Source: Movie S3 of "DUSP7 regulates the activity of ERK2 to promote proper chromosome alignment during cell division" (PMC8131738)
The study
The authors ask what DUSP7, a dual-specificity phosphatase with selectivity for the kinases ERK1/2, does during division of human cells. They change DUSP7 or ERK2 levels or activity and examine mitosis in fixed and living cells.

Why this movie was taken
It belongs to a live-imaging comparison of control siRNA and DUSP7 siRNA. The cells are human HCT116 expressing GFP-H2B (a label on chromosomes), here transfected with DUSP7 siRNA to deplete DUSP7 and synchronised with thymidine. Imaging began six hours after thymidine release and ran for 18 hours at 37°C in 5% CO2, with a 20x air objective. This file is the bright-field channel, so the GFP label is not shown; the GFP channel is a separate movie. It is a single small greyscale panel cropped around a representative cell. Images were taken every 5 minutes; each distinct frame is one time point, repeated many times in the file (about 31 distinct frames). No clock or scale bar is given, and where the clip starts within the 18 hours is not stated.

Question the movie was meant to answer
How does a cell treated with DUSP7 siRNA go through division, and how long does it take?

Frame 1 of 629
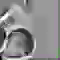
These are HCT116 colon carcinoma cells, growing as a small adherent cluster beside open substrate and transfected with siRNA to deplete DUSP7. DUSP7 removes activating phosphates from ERK1/2, so its loss is expected to alter how long or how strongly ERK stays active. The movie probes whether that matters for mitosis. Normally a cell entering mitosis loosens its adhesions and stiffens its actomyosin cortex while osmotic pressure rises, so it rounds up. Chromosomes attach to the spindle, and the checkpoint delays anaphase until kinetochores are properly attached. Cytokinesis then splits the cell and the daughters respread. In bright field, refraction makes rounding and cleavage readable, whereas chromosome alignment largely needs the separate H2B channel.

At this moment one cell at the edge of the cluster is thick and domed, with a strongly refractile edge. It may be rounding for mitosis or may simply be less spread, because no chromosome plate or furrow is resolved. The companion H2B movie of the same cell shows a single broad, fairly even nucleus, so the cell is probably in late G2 or early prophase, although this opening image is coarsely decoded in both channels. Between the domed cell and its upper neighbour lies a smooth gap of open substrate with a small dark body in it, too plain to be read as a spread cell and its nucleolus.

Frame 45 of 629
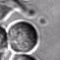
The domed cell is now the clear candidate for division: it is rounding up. Over the first 10 minutes its outline goes from slightly elongated to nearly circular, with a continuous refractile edge, although it still touches its neighbours. This fits early mitosis, when CDK1 activity promotes adhesion loosening and cortical tension works with osmotic pressure to make a sphere.

Inside, a compact dark body that was distinct 5 minutes ago has become faint among the granules. It may be a nucleolus, which normally disassembles in prophase as rRNA transcription shuts down, but a vesicle or a focus change could look the same. No plate or furrow is visible here. In the companion H2B movie of this cell, the even nucleus has shrunk and broken into bright clumps around a dark centre over these 10 minutes, so the chromosomes have condensed and late prophase or early prometaphase is the likeliest stage. Nothing yet shows an effect of DUSP7 loss.

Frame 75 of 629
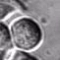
The cell stays rounded and undivided over another 5 minutes, so it has not reached cytokinesis. Its diameter barely changes, but it moves about a sixth of its diameter further toward the open substrate, and its contact with the adjacent cell has flattened as that neighbour's border advances. Neighbour pressure on a weakly attached cell could explain this small displacement; active migration is less likely in a cell this round.

Inside, the granular cytoplasm has rearranged, and a short oblique streak now lies near the centre. It is not a metaphase plate: in the companion H2B movie the condensed chromosomes lie in separate clumps around a dark centre at this time. Organelles or a focus shift could produce the streak. Early prometaphase is therefore the best reading. Small dark bodies are distinct again, which weakens the earlier suggestion that a fading spot marked nucleolar disassembly. The time spent rounded is still too short to suggest any delay from DUSP7 loss.

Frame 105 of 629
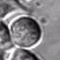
The cell remains rounded and undivided after another 5 minutes, with no furrow or elongation to indicate anaphase. It looks slightly more compact along the axis facing the neighbour below, whose domed edge has advanced against it, and it has shifted away from that neighbour. Its earlier drift toward open substrate has not continued, which fits a weakly attached sphere being nudged by moving neighbours while its cortex holds it nearly circular.

Inside, the cytoplasm has reorganised again. The central oblique streak is gone, replaced by several faint striations at a different angle and patches near the free side, so the streak gives little support to an aligned structure. The companion H2B movie now shows chromosome arms pointing outward from a central hole, a prometaphase arrangement with no plate. About 10 minutes of clear rounding, and 20 minutes since the clip began, is not unusual for a human cell, so no delay can be attributed to DUSP7 loss.

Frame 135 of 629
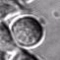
The cell is still held in its rounded, pre-cleavage state: over another 5 minutes its diameter is essentially unchanged, and it neither elongates nor furrows. A stable sphere fits sustained cortical tension balanced by internal pressure while CDK1 activity remains high. The side facing its neighbours has flattened into a longer oblique contact, and the cell has edged slightly toward open substrate again, so the earlier pause in that drift was brief. Crowding by neighbours remains the likeliest cause.

The cytoplasm has rearranged once more. The dark bodies near the free side are no longer distinct, and the striations have given way to patches separated by pale lines that meet near the centre. This might reflect organelles arranged around a spindle, but focus could also produce it. No plate is resolved here, and the companion H2B movie shows a rosette with arms projecting outward, so the cell is in prometaphase. About 15 minutes of clear rounding still says nothing about a delay from DUSP7 loss.

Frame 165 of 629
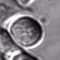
The cell remains rounded and uncleaved after another 5 minutes, with its diameter nearly unchanged, so it is still holding high cortical tension and has not begun anaphase elongation or furrowing. It has slipped slightly back toward the cluster, narrowing the cleft beside its upper neighbour, while its oblique contact with the lower neighbour has lengthened. The earlier drift toward open substrate was therefore not a steady push. Back-and-forth jostling of a weakly attached sphere fits better.

Inside, the pale lines that met near the centre are gone. Coarser bright and dark texture now crosses the middle, with smoother cytoplasm around much of it. It could suggest chromosomes gathering at an equator, but the companion H2B movie still shows a rosette with arms splayed in several directions at this time, so the band is not a metaphase plate and is more likely organelles or focus. About 20 minutes of clear rounding is still compatible with ordinary mitosis and does not show a DUSP7-dependent delay.

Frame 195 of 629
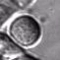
The cell is still rounded and undivided after another 5 minutes, about 25 minutes into clear rounding. It holds a nearly constant diameter without elongating or furrowing, so its cortex remains evenly tense and there is no sign of anaphase. It has slipped a little further back toward the cluster, and its contact with the lower neighbour is straighter. The upper neighbours have also changed shape, which again fits a weakly attached sphere being repositioned within a moving group.

The cytoplasm has changed more: the coarse texture across the middle has given way to finer, more evenly spread granules, with a short, pale oblique streak off centre. Neither marks the chromosomes reliably, because the companion H2B movie shows the same open rosette as before, with arms pointing outward and no plate. The cell is therefore still in prometaphase. In the control siRNA movie, a cell that also starts with an uncondensed nucleus has separated its chromosomes by 35 minutes, the same elapsed time as here. This cell is now behind it, although one pair of cells cannot establish an effect of DUSP7 loss.

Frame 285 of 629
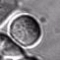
The cell is still rounded and uncleaved after another 15 minutes, making about 40 minutes of clear rounding and 50 minutes since the clip began. Its diameter is nearly constant, with no anaphase elongation or furrow, so cortical tension and probably CDK1 activity remain high. The control siRNA cell had separated its chromosomes by 35 minutes from a similar starting nucleus, so this cell is already slow by comparison. The companion H2B movie shows why cleavage has not come: throughout these 15 minutes the chromosomes stay in an open rosette without forming a plate. Unattached or poorly attached kinetochores keeping the spindle checkpoint active would fit, but neither movie reports attachment, and one cell per condition cannot tie it to DUSP7 loss.

The upper neighbour pressed closer midway, briefly making the cell slightly angular, then drew back and opened a narrow cleft. The cell returned to a near-circle, as expected of a tense, weakly attached sphere. Inside, dark granules and fine curved lines now replace the even texture. These may be organelles displaced around a spindle, but they could also be optical.

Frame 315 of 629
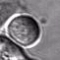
The cell is still rounded and unfurrowed after another 5 minutes, now about 45 minutes of clear rounding, so it has not visibly begun to divide. It has shifted toward the cluster, and the cleft from its upper neighbour has closed, with their refractile borders merging along most of that side. The cell now sits in the pocket between its two neighbours, slightly broader toward them while its free side stays smoothly curved. Renewed neighbour contact, with the weakly attached cell deforming a little to fit, explains this better than anaphase elongation: the broadening is small and the equator shows no constriction.

The fine curved lines inside have been replaced by irregular patches and a few dark granules, so they probably were not a stable spindle-related structure. In the companion H2B movie the chromosomes are still a single, roughly round group with a paler centre, a little more compact than 5 minutes ago but without a plate. A prolonged prometaphase is therefore the reading that fits both channels, though its link to DUSP7 depletion needs many control cells.

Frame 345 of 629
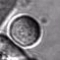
The cell is still in its rounded, pre-anaphase state after another 5 minutes, about 50 minutes into clear rounding. The upper neighbour has pulled back, and a cleft has reopened between its now straight edge and the rounded cell. Once released, the cell has lost its slight broadening toward the cluster and become nearly circular on that side, while staying flattened against the lower neighbour. This supports contact rather than anaphase elongation as the cause of the earlier shape change, and shows that the cortex is still tense enough to restore a sphere within minutes.

The irregular patches inside have given way to finer granules clustered around the middle, with a small dark body beside them. The companion H2B movie shows the chromosomes drawn into a more compact ring, with no plate or separated masses. The spindle may be gathering them slowly toward its equator, or the view may be changing as the spindle turns. Checkpoint-delayed anaphase is a reasonable guess as rounding lengthens, though unattached kinetochores and a role for DUSP7 loss remain untested here.

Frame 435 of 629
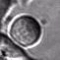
The cell is still held in its rounded, uncleaved state after another 15 minutes, making roughly 65 minutes of clear rounding and 75 minutes since the clip began. With no elongation or furrow it has not started anaphase, and CDK1 activity presumably remains high. That is more than twice the 35 minutes by which the control siRNA cell had separated its chromosomes, so this cell is clearly delayed before anaphase. The companion H2B movie shows progress within the delay: the chromosomes draw together into a tighter group by the end, while a few still project from one side. Persistent checkpoint signalling from poorly attached kinetochores could explain the wait, but phototoxicity or after-effects of thymidine could too, and DUSP7's role needs many control cells.

The upper neighbour advanced against the cell again, then retracted and opened a wider gap with a small dark body in it, perhaps a remnant of the neighbour's edge. The sphere barely deformed and kept its flat contact with the lower neighbour, so its cortex remains tense. Inside, granular material lies mostly toward that neighbour, with a smoother, darker zone on the free side, though edge shading contributes.

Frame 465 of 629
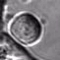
The cell is still rounded and uncleaved about 70 minutes into clear rounding, but its chromosomes have now gathered. The companion H2B movie shows them as a short, dense bar, probably a metaphase plate seen edge-on, with a small piece still off the plate on the side toward the cluster. That is one or a few chromosomes not yet aligned, enough in principle to keep the checkpoint active.

The cell's overall size is unchanged, but a shallow dent has appeared on the side facing the upper neighbour, and the free side is slightly angular. The upper neighbour has withdrawn further and looks thicker and darker, so direct pressure is unlikely to explain the dent. A residual attachment, a small bleb beside it or local cortical contraction are possible. An early furrow is unlikely: there is no opposite constriction, the dent does not lie where the bar points to the cortex, and the chromosomes have not separated.

The small dark body in the gap stayed as the neighbour's edge withdrew, so it is probably left-behind material or attached to the rounded cell. The cell has moved with the lower neighbour's advancing border, keeping their flat contact. Inside, curved granular texture surrounds a few dark spots near the centre; they lie about where the bar is, so some may be chromosomes, although bright field alone does not show it.

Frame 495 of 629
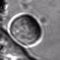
The cell is still rounded and uncleaved about 75 minutes into clear rounding, so its delay before cytokinesis continues. The shallow dent facing the upper neighbour has smoothed out within 5 minutes, and the small dark body beside it is no longer distinct. A cytokinetic furrow would normally deepen over this time, so the dent was probably a temporary cortical deformation, perhaps caused by a local contraction or an attachment that let go.

The cell is now slightly longer parallel to its contact with the lower neighbour, whose border has steepened and advanced along its flank. Neighbour pressure explains this better than anaphase elongation, because the change is small and there is no paired constriction. The upper neighbour, thin and spread before it withdrew, now shows coarse bright and dark granules; it may be retracting, thickening or dying.

Inside, the central dark spots have given way to irregular patches, with a bright granule near the contact side. In the companion H2B movie the compact bar has been replaced by an open ring of undivided chromosomes. The simplest reading is that the spindle has turned so that the plate is seen face-on; loosening of the plate is also possible. Either way the cell remains before anaphase, and any role for DUSP7 loss is unresolved.

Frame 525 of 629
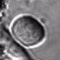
The cell has lost more of its spherical shape, but it has neither cleaved nor begun anaphase about 80 minutes into clear rounding. The slight lengthening noted earlier has persisted and increased a little, while the free side has flattened roughly opposite the contact with the lower neighbour. The outline is now a blunt oval, about 18% longer than wide, with a sharper corner at the cluster end.

This shape could be mistaken for anaphase B, when the spindle lengthens and the cortex relaxes at the poles and contracts at the equator. The companion H2B movie argues against that: the chromosomes are still one broad, undivided disc, with no second mass. Squeezing against the lower neighbour probably contributes, and a small dark body already outside the free side now touches the flattened stretch, so local contact there could add to it. There is also no true paired furrow.

Inside, the bright granule is gone and the texture is finer. The cell is most likely in metaphase or late prometaphase with its plate tilted toward the viewer, still awaiting whatever releases the checkpoint.

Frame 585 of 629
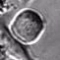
The cell has now entered anaphase, though it has not cleaved, about 90 minutes into clear rounding and 100 minutes since the clip began. Its free side first became rounder again, then within the last 5 minutes its long axis switched: it now extends away from the lower neighbour, with straight flanks facing each other across the middle. The companion H2B movie settles the stage: the chromosomes were still one mass 5 minutes before and now form two, about half a cell diameter apart, along the same new axis.

Neighbour pressure explains paired flattening poorly, since the flank toward open substrate has no cell pressing on it. In other human cells, Ect2 at the anaphase spindle midzone repositions RhoA activity to build an equatorial actomyosin band (PMC3763371). Its contraction could flatten the cortex before a furrow ingresses, and would place one daughter by the neighbour and the other on the free side. No indentation is visible, whereas the control siRNA cell was already furrowed at its anaphase image.

Faint H2B signal remains between the two masses, where the control shows none. It may be stretched arms early in separation, lagging chromosomes or a bridge. The delay lay almost wholly before anaphase; its link to DUSP7 depletion still needs many control cells.

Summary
A dividing human cell rounds up through adhesion loosening, cortical tension and osmotic pressure, and holds that shape while CDK1 stays active. The spindle checkpoint delays anaphase until kinetochores are attached; anaphase then permits equatorial furrowing. The clip holds 21 distinct images at 5 minutes each, so it spans 100 minutes. This DUSP7 siRNA-treated cell is domed at the start, though the first image is poorly decoded, and clearly round by 10 minutes (frame 45). It then stayed rounded, with diameter constant to within about 3%, for 90 minutes. Neighbours repeatedly pressed on it and withdrew, and its sphere recovered, which fits a tense, weakly attached cortex. A shallow dent at 80 minutes (frame 465) smoothed out within 5 minutes. At 100 minutes (frame 585, the last distinct image) opposite flanks had straightened and the long axis had switched. No furrow or daughters appear. Bright field never established a metaphase plate, but the companion H2B movie follows the same cell: a nucleus at the start, condensed chromosomes by 5 to 10 minutes, an open prometaphase rosette to about 55 minutes, tightening to a bar with a straggler at 80 minutes, a ring or disc at 85 to 95 minutes, and two masses at 100 minutes.

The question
The movie, read with its H2B partner, answers this for one cell. It went from an uncondensed nucleus to early anaphase in 95 to 100 minutes and the clip ends before cleavage. The control siRNA cell, also starting with an uncondensed nucleus, had separated its chromosomes and begun to furrow by 35 minutes. Nearly all of the extra time was spent before anaphase, most of it with chromosomes not gathered into a plate. So the DUSP7-depleted cell does divide its chromosomes, but slowly. One cell per condition cannot show that DUSP7 loss caused the delay; phototoxicity, thymidine after-effects and off-target siRNA remain possible. Many timed control cells and siRNA-resistant DUSP7 rescue are needed.

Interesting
First, the cell kept its size and tension for 90 minutes, even as neighbours pushed and withdrew. Its rounding machinery therefore seems intact, and the defect probably lies in chromosome alignment. I am moderately sure. Checkpoint inhibition with an MPS1 inhibitor, alongside H2B and MAD2 imaging, would test whether unattached kinetochores hold it.

Second, the compact bar at 80 minutes became an open ring 5 minutes later, without anaphase. The spindle probably turned, showing the plate face-on. The plate might instead have loosened; in other human cells, prolonged metaphase can end in scattered chromatids (PMC3149067). Confidence is low. Labelled spindle poles imaged in three dimensions would distinguish these.

Third, faint H2B signal remained between the separating masses, unlike in the control. In HCT116 cells depleted of the chromokinesin Kid, late alignment raises the frequency of lagging chromosomes (PMC6359495), so slow alignment here might have left faulty attachments. The signal may only be stretched arms early in anaphase. Imaging every 30 seconds through division, and scoring micronuclei in many cells, would test it.

